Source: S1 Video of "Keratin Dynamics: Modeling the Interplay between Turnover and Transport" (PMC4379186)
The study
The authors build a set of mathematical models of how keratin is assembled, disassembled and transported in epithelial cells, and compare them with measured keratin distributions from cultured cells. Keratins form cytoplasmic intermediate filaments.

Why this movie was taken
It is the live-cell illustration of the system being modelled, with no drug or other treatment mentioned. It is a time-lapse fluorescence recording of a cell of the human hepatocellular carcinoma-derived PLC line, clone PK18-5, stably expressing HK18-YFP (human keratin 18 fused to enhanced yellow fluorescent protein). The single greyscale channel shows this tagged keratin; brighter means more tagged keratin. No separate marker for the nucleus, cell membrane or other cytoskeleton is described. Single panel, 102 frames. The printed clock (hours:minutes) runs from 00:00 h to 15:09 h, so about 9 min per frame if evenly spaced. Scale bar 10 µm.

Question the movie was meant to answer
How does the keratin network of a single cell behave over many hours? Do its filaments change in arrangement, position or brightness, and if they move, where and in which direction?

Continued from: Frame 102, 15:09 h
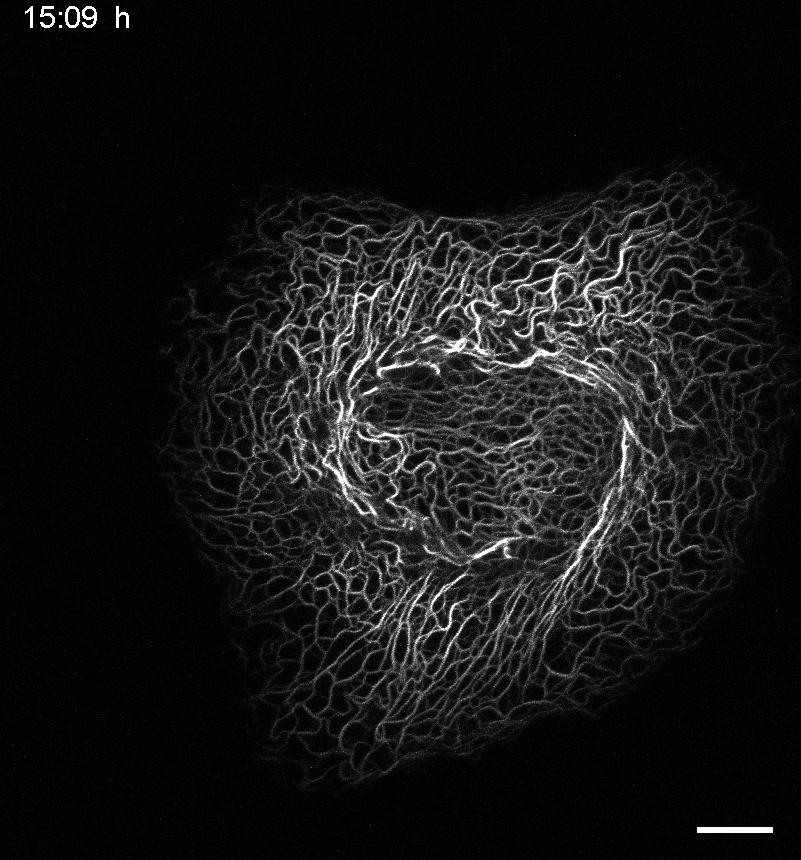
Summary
Keratin 18 and its type II partner form a connected network around the nucleus, reaching toward the cell edge. Filaments move, bundle and separate without the whole network being dismantled. The cell first migrated toward its broad lamella, carrying its perinuclear cage about 30 µm by 05:42 h, while filaments streamed in from the flanks and built a bright front belt. Migration stalled near 05:06 h and the cell extended a new corner. Throughout, mesh moved inward from the edge at about 0.1 µm/min, even after the outline became nearly fixed at about 06:00 h. Old-front cables were drawn in and the belt broke up by 07:57 h, while cables converged near the new corner and were hauled against the cage between 11:15 and 12:45 h. The cage turned in two episodes of the same sense: about 35° before 05:06 h, and roughly 50-70° from about 10:00 h, with a pause near 12:00 h. By 15:09 h the cell was broader, with thick bundles rimming the cage and mesh reaching its margins. Actomyosin, adhesions and microtubule motors probably supplied the forces, but none was labelled.

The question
Yes for arrangement, position and direction; only partly for brightness. The graded mesh at 00:00 h becomes a bright-rimmed cage with aligned cables at 05:42 h, then a fan-shaped node and old-front tangle at 09:36 h. Movement is mainly inward. Mesh a few micrometres inside the edge travels toward the cage from every side in almost every interval, typically 2-10 µm, while the margin changes by about 1 µm after 06:00 h; the node itself travels about 17 µm between 09:36 and 12:09 h. The exception is the first two hours, when front mesh was carried forward with the migrating cell. Cage migration and rotation add to this flow. Keratin signal in the image roughly doubles by about 07:00 h, although cell area grows only some 10-15%, then stays level. More filament, expression, flattening or focus could explain the rise, and local brightening mostly accompanies bundling.

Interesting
1. The outer 5 µm sends inward about one and a half to two times its own keratin each hour, yet stays filled, visible at 12:09 and 15:09 h. Stretching old mesh cannot supply this for hours, so assembly near the edge is likely; the level total after 07:00 h also suggests removal farther in, as the keratin cycle proposes [PMC4805305]. Confidence in inward flow is high, in assembly moderate, in central disassembly low to moderate, because filaments could leave the imaged plane. Photoconvert lamellar keratin, follow entry of unconverted subunits at the edge, and image volumes.

2. The cage turns while the mesh outside moves mostly inward, with slip zones between them from about 11:42 h, suggesting tighter coupling to the nucleus than to the lamella. Confidence in keratin rotation is high, in nuclear rotation moderate. Label DNA, track both, and perturb dynein, myosin II, or plectin, which links keratin to nesprin-3 at the nuclear envelope [PMC4805305].

3. The convergence node near the new corner forms by 08:06 h, then moves inward, fastest from 11:42 to 12:45 h, together with the surrounding mesh while the visible margin holds. This favours transport over recoil, with release from adhesion-linked actin a plausible trigger; confidence in the movement is high, in its cause low. Image paxillin and actin together with keratin, and cut cables by laser to distinguish recoil from sustained transport.

